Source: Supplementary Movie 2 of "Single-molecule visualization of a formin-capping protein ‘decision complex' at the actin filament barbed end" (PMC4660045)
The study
The authors use multi-wavelength single-molecule TIRF microscopy on purified proteins, with no cells, to examine how the formin mDia1, which promotes actin assembly, and capping protein (CP), which arrests filament growth, act on the fast-growing (barbed) ends of actin filaments. The two proteins carry different dyes so that individual molecules can be followed.

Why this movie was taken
It is the condition without CP, for comparison with movies in which labelled CP is added. Rabbit muscle actin, about 10% labelled with Alexa Fluor 488, is shown in blue (it looks cyan in this file). SNAP-tagged mDia1 labelled with a 549 dye is shown in yellow. The text gives 50 pM mDia1 and 3 µM profilin, with actin at 0.5–1 µM. There is one panel: a circular field 60 µm in diameter. By the general methods, images were taken every 5 s; no clock is printed. Playback is 31× real time.

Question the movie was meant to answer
Without CP, what do the actin filaments do over time, and where are the labelled mDia1 molecules relative to them?

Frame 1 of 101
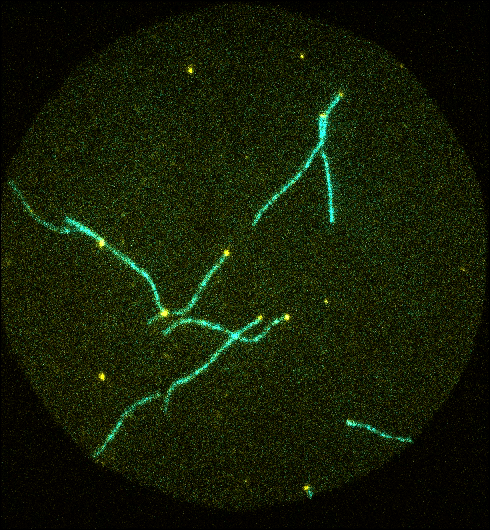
Purified actin filaments are polymerising on a coverslip here, with no cell around them. Each filament is polar: subunits add mainly at the barbed end, and profilin, bound to most free monomers, suppresses spontaneous nucleation and growth at the pointed end. In other work, the dimeric formin mDia1 encircles the barbed end with its FH2 domains and steps onto each new subunit, while its FH1 domains recruit profilin–actin and speed elongation. In cells, capping protein would compete for that end and arrest it. This movie leaves CP out, so it tests whether filaments keep growing and whether mDia1 rides their tips.

Assembly is already well under way, with many filaments roughly 10–20 µm long, or thousands of subunits. Several carry an mDia1 spot at just one end, as expected for barbed-end binding, although only growth will confirm the polarity. Two mDia1 spots near the top sit where two filaments run together and end at different points; the spot partway along the left-hand filament may likewise mark the end of an overlapping one. Other filaments show no clear mDia1 at their visible ends, so they may have free barbed ends or unlabelled formin. Isolated mDia1 spots without actin are probably molecules stuck to the glass.

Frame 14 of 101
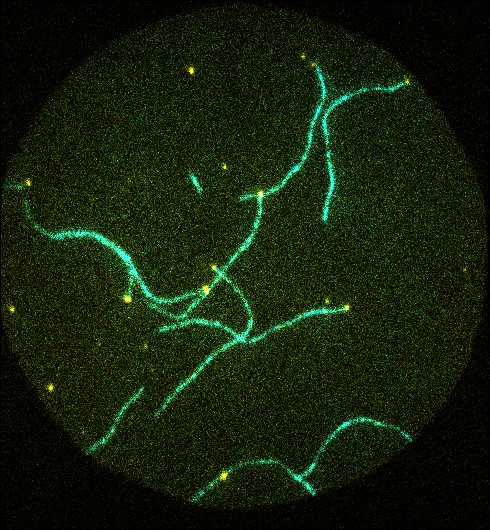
The filaments are elongating quickly at their mDia1-bearing ends, which identifies those as the barbed ends and shows mDia1 tracking them processively. Tips followed through the interval, such as the central one and the upper right one, advance about 8 µm in roughly 65 s with mDia1 still attached. That is about 0.12 µm/s, or 45 subunits per second: some 3,000 additions without losing the formin. The opposite ends swing but show little growth, as expected for pointed ends with profilin present.

The mDia1 spot partway along the left-hand filament has separated at the tip of its own filament, confirming the suspected overlap. The lower right filament grows comparably and carries a dim mDia1 signal at its tip in several frames, so it too is probably formin-bound. The short new filament without visible mDia1 probably landed from solution, since it was already about 2 µm long when first seen. Several isolated mDia1 spots stay fixed, consistent with adsorption to the glass.

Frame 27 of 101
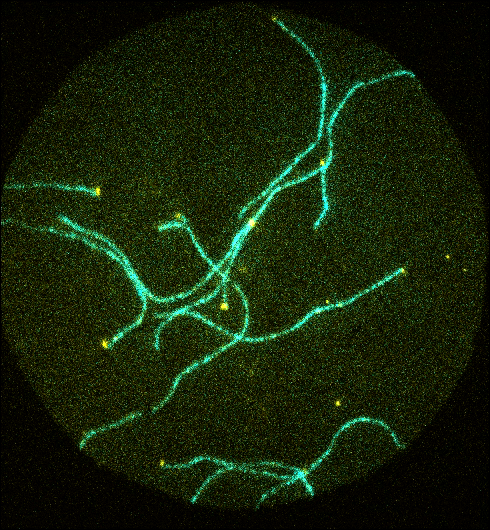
Every mDia1-bearing barbed end I can follow within the field keeps elongating without arrest, as expected with no CP to compete. The top, right-hand and central tips each gain another 7–9 µm, holding near 0.12 µm/s. The same mDia1 spots have probably now ridden through some 6,000 additions each over two intervals.

The single bright spot at the bottom was two formins crossing. Two filaments of opposite polarity had grown toward each other, and their mDia1 tips now pass and move apart, neither stopping the other. Late on, another mDia1-tipped filament appears near the centre, probably settling from solution. The upper right filament reaches the field edge, so its lost tip signal need not mean formin release.

The short filament without visible mDia1 offers a useful contrast: it swivels and lengthens steadily by only about 0.7 µm, near 0.01 µm/s. A second short filament without mDia1 lands beside the upper right filaments early in the interval and grows as slowly. Slow but steady growth fits free barbed ends better than blocked ones. Several isolated mDia1 spots vanish, through bleaching or desorption.

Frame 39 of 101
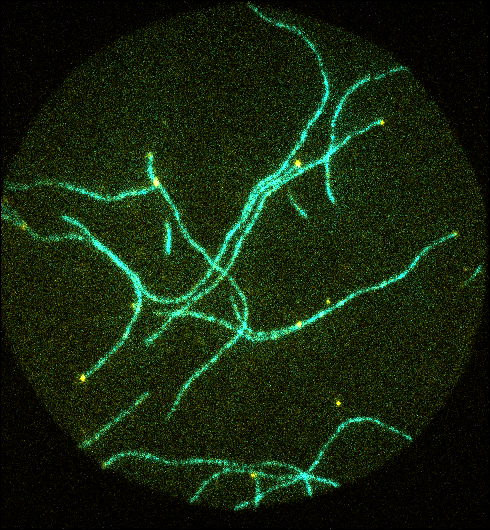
The mDia1-bound barbed ends are still elongating without a visible pause, and the formin stays at each tip I can follow. The left, right-hand and upper tips advance about 7–9 µm in 60 s, still near 0.12–0.15 µm/s. The central filament, newly arrived earlier, also grows by several micrometres, although its trailing end shifts too, so part of its tip's movement is gliding. Another mDia1-tipped filament extends into view from the bottom edge, while the top tip grows out of the field.

The two short filaments without visible mDia1 swivel freely and each lengthen by about 0.7 µm, near 0.012 µm/s. That is roughly tenfold slower than the formin-bound ends, or about 4 subunits per second, and close to rates known for free barbed ends at this actin concentration. Free ends are therefore much likelier than blocked ones.

Toward the lower left, two filaments that have lain end to end with a small gap since the start swing together and then apart. They were never one filament, so this is not breakage. Neither facing end shows mDia1, and neither visibly extends to close the gap.

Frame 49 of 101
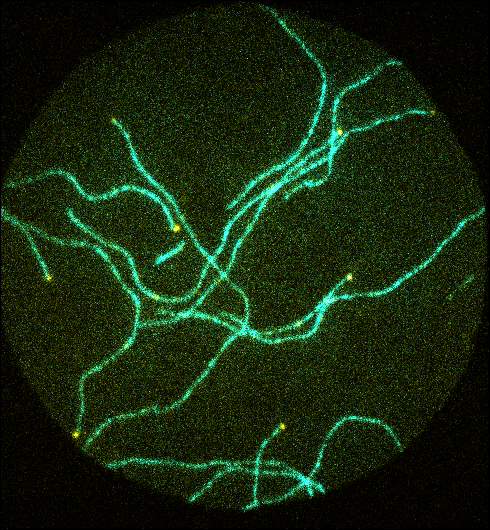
The mDia1-bound barbed ends continue to elongate without arrest, and I see no formin release from the tips that stay in view. The upper left, left-hand, lower left and upper right tips each advance 6–7 µm in about 50 s, near 0.13 µm/s, or roughly 45–50 subunits per second. The filament that settled near the centre earlier has been growing along the long right-hand filament. Its mDia1 runs past a fixed spot and then leads its own shaft away, so this was a separate barbed end following a neighbour. The filament entering from below likewise grows several micrometres behind its mDia1.

The short central filament without visible mDia1 turns freely but gains only about 0.6 µm, roughly tenfold less, as expected for a free barbed end without FH1-delivered profilin–actin.

The two facing ends at the lower left swing back and touch at a small kink. Another short filament comes to touch a neighbour's end. Either contact could be annealing, but simple overlap is equally possible unless they later move as one.

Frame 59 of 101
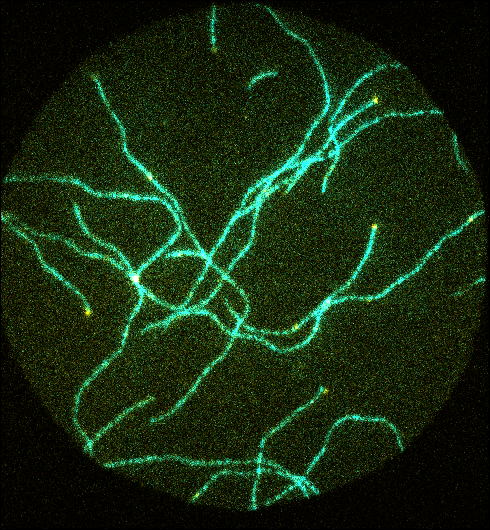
Formin-driven elongation continues without arrest, as expected with no CP. The upper left, left-hand, upper right, right-hand and bottom barbed ends each advance about 6–7 µm in 50 s, still near 0.13 µm/s, with mDia1 on every tip. Another mDia1-tipped filament grows in from the top, while the lower left tip reaches the field edge and is lost from view.

The filament at centre left grows its mDia1 tip straight across the short filament, then reaches a long neighbour. There the tip lingers for the last 15 s or so while the shaft behind it bows outward. The contact may be hindering the tip while subunits still add, although sideways drift could also bend the filament.

The lower left ends that met at a kink separate again, so they had not annealed. The short central filament still lengthens little, though its far end now overlaps a neighbour. Another short filament without clear mDia1 appears near the top, probably landing from solution.

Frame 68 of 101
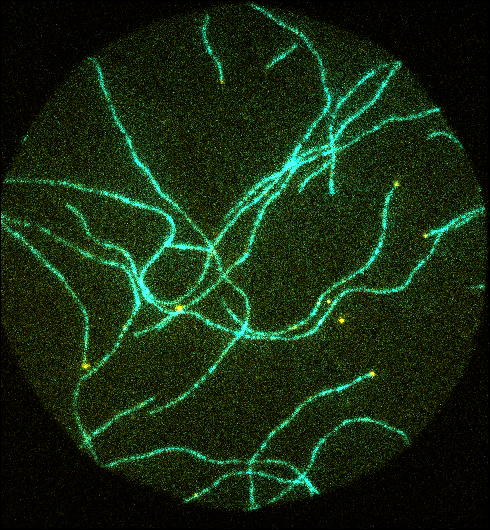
The mDia1-bound barbed ends keep elongating without arrest. The left-hand, right-hand and lower tips each advance about 6–6.5 µm in 45 s, near 0.14 µm/s, and each still carries its formin. The upper right and upper left tips reach the field edge, while another mDia1-tipped filament enters from the right and grows inward at a similar pace.

The centre-left tip, which had lingered against its neighbour, was not stalled. Its mDia1 first edges along the contact, then sweeps around by several micrometres, and the shaft behind it now forms a smooth loop. The tip was probably deflected while subunits kept adding beneath the formin, though sideways bending contributes to its movement.

The short upper filament without visible mDia1 swivels and drifts but lengthens only about 0.5 µm, again fitting a slower free barbed end. New mDia1 spots beside the right-hand filament stay fixed, so they are probably adsorbed to the glass and not tracking ends. The lower left ends approach again and part, still not annealed.

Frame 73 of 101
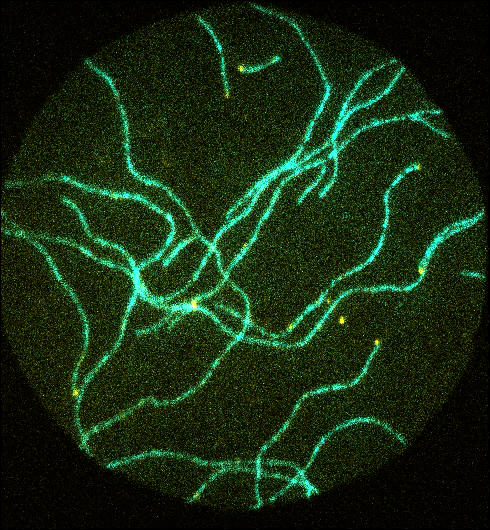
MDia1 joins one end of a slow-growing filament here, the first such gain I can see, but it does not switch that filament to fast growth. The short upper filament acquires a bright spot at its left end about midway through the interval. The spot stays with that end for the remaining 10–15 s as the filament swings, so it is attached to the filament and not stuck to the glass. A separate mDia1 marks the nearby longer filament's tip, so the two are not confused. Yet the short filament only goes from about 4.9 to 5.1 µm, continuing its earlier pace near 0.01 µm/s, where formin-driven elongation would have added well over 1 µm. The molecule may be bound unproductively, sit on the filament side, or be at the pointed end; the movie does not mark which end is which.

The left-hand, right-hand and lower formin-bound tips each advance about 3.5 µm in 25 s, near 0.14 µm/s, without arrest or release. The looped tip shifts only about 2 µm and stays against its neighbours, so its growth is hard to read. The short central filament without mDia1 pivots but does not measurably lengthen. The lower left ends touch and part again, still not annealed.

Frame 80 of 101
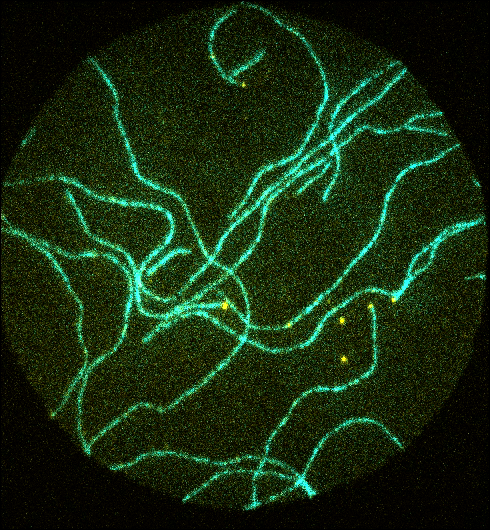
The mDia1-bound barbed ends go on adding subunits without visible arrest. The tip growing inward from the right and the lower right tip each advance about 4.5 µm in 35 s, near 0.13 µm/s, with formin still attached. The inward-growing tip follows a neighbour, and the gap opening between their shafts shows two filaments, not one. The upper right tip reaches the field edge, so its lost signal does not indicate release.

The looped filament's mDia1 tip emerges from the central crossing and moves nearly 4 µm onto open glass, supporting the view that contact had deflected it without stopping assembly.

The short upper filament's newly bound mDia1 stays on its end for one more frame, until that end swings against the longer filament. From the next frame no bright spot is seen there, so the association lasted only about 20 s before the molecule left, bleached, or became hidden by the overlap. The longer filament's own mDia1 tip curves past the crossing and remains visible. The short filament's exposed length stays about 5 µm, with no sign of fast elongation. The short central filament without mDia1 pivots and lengthens little, still fitting a free barbed end.

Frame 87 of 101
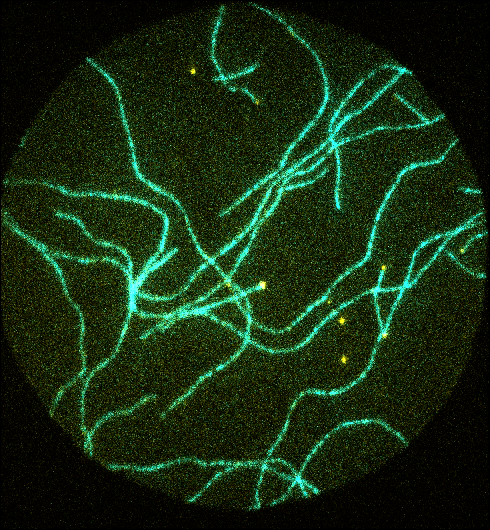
Most mDia1-bound barbed ends are still elongating at full speed, as expected without CP. The lower right tip and the one that grew in from the right each advance about 4.5–5 µm in 35 s, near 0.13–0.14 µm/s, passing close to each other in opposite directions with formin still attached. The formerly looped tip gains roughly 5 µm across open glass, so its contact left the formin able to keep elongating, although straightening of the shaft may add to its movement. Another mDia1-tipped filament enters from the right.

One formin-bound end is slower. The long curved filament near the top keeps its mDia1 but adds only about 2.5 µm along its shaft, near 0.07 µm/s, roughly half the usual rate. Its formin may be less effective at delivering profilin–actin, but nothing here tests that.

The short upper filament's far end now protrudes past the crossing without mDia1, and its length has changed little. The mDia1 that rode this end before the contact is no longer visible, and it left no run of fast growth behind, so that binding was brief and unproductive.

The lower left ends, joined at a kink at the start, part once more, still not annealed. Several fixed mDia1 spots come and go without moving, consistent with transient adsorption and bleaching.

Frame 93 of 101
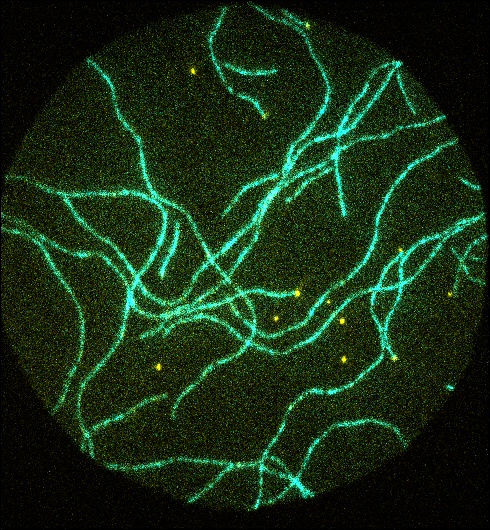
The mDia1-bound barbed ends go on elongating without arrest or release. The formerly looped tip extends smoothly across open glass by about 4.4 µm in 30 s, near 0.14 µm/s, its bright formin always at the leading end, so the earlier contact left no lasting slowdown. The two tips that passed each other on the right each advance about 3 µm as their shafts bend, so straight-line distance probably understates subunit addition. The long curved filament near the top remains the exception: it adds only about 2 µm behind its mDia1, again about half speed. Another mDia1-tipped filament enters from the top and keeps growing inward.

The short central filament swings clear of the crowded crossing and shows both ends, neither with mDia1. It is now about 6–7 µm long. If it is the one first seen at about 2.5 µm, it gained some 4 µm in about 400 s, near 0.011 µm/s and roughly tenfold slower than formin-bound neighbours. That favours a free, slowly growing barbed end over a blocked one. The short upper filament likewise pivots without mDia1 and lengthens little.

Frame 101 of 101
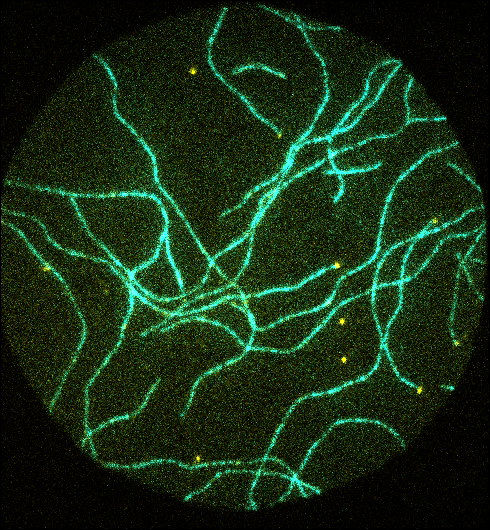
The mDia1-bound barbed ends are still elongating at the end of the record, so without CP none that I could follow shows a lasting arrest. The tip that earlier escaped its loop advances about 6 µm in 40 s, and the two that passed each other on the right gain roughly 5–5.5 µm, all near 0.13–0.15 µm/s with formin attached. The long curved upper filament also keeps its mDia1 but adds only about 3 µm, so formin-bound ends are not all equally fast.

The filament near the top edge loses its mDia1 spot in the last two frames, just as its end reaches the dim rim of the illuminated field. Its true tip may simply have grown out of view; bleaching or formin release is possible, but nothing here decides between them.

The short upper filament now lies clear of its neighbour, about 6–7 µm long with no lasting mDia1 spot at either end, and it has kept the same slow pace throughout. Its earlier mDia1 therefore did not become a stable, growth-promoting formin. The short central filament also lacks visible mDia1. Together they suggest that processive mDia1, delivering profilin–actin, accounts for the fast growth, while free barbed ends elongate slowly.

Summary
Purified actin filaments elongate here by adding subunits at barbed ends that carry the formin mDia1. In other work its FH2 dimer encircles the end and steps with each addition, while its FH1 domains deliver profilin–actin. At the start, filaments are already 10–20 µm long and several carry mDia1 at one end. By 65 s those ends have advanced about 8 µm with mDia1 attached, identifying them as barbed. From then to 500 s nearly all grow at about 0.12–0.15 µm/s, roughly 45–55 subunits per second, while opposite ends barely lengthen. One mDia1-tipped filament, entering from the top at about 255 s, grows at only half that rate. More mDia1-tipped filaments enter, and the network becomes denser. One tip meets a neighbour at about 280 s, is deflected into a loop, then grows on across open glass from about 400 s. Three short filaments without visible mDia1 lengthen steadily at about 0.012 µm/s, roughly tenfold more slowly, as free barbed ends would. At 350–365 s mDia1 rides one end of one of them, but its growth does not speed up, and the spot is gone once that end touches another filament.

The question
Without CP, filaments carrying mDia1 elongate persistently and fast, with the formin at the growing barbed tip. Frames 1–14 establish the polarity. One mDia1 then stays at its tip from frame 12 to frame 101, about 445 s, over roughly 55–60 µm or some 20,000 additions, including a deflection. Another runs about 42 µm in 320 s before leaving the field. Such runs fit the slow dissociation of mDia1 measured elsewhere, about 8 × 10⁻⁵ per second, and 45 subunits per second is the rate found there for labelled mDia1 at 1 µM actin and 4 µM profilin (PMC4660058). Other mDia1 spots sit fixed on glass, probably adsorbed, or appear along shafts, where some proved to be tips of overlapping filaments. The movie answers the question clearly for tips that stay in view. It gives only a lower limit on how long mDia1 stays bound, because most tips leave the field. In a companion movie with CP, a formin-driven tip stops and stays stopped for minutes, which no tip followed here does.

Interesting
1. The deflected tip kept its formin and later grew at full speed. mDia1 may tolerate contact and filament bending. I am confident of the outcome, less so of speed during contact. Growing tips against fixed barriers in microfluidic flow, at known force, would test this.

2. Three short filaments without lasting mDia1 grew linearly at about 0.012 µm/s, or 4 subunits per second. They are probably free barbed ends, and the steadiness argues against surface blocking, though unlabelled formin that slows growth is possible. The mDia1 that sat on one end for about 20 s changed nothing, so it may have bound unproductively, on the side, or at the pointed end. Seeded filaments of known polarity, with mDia1 added later, would separate these.

3. One formin-bound filament grew at about 0.06–0.07 µm/s while its neighbours in the same solution grew at 0.13. A partly defective formin is a guess; it is a single case. Rates from many single tips would show whether a slow class exists.

4. Two ends at the lower left met and parted repeatedly without joining. One belongs to a filament with mDia1 at its other end, so it is pointed; the second also hardly grew. Both may be pointed ends, which cannot anneal, and they were already separate at frame 1, which argues against later breakage. I am moderately sure. Polarity-marked, two-colour filaments would test this.

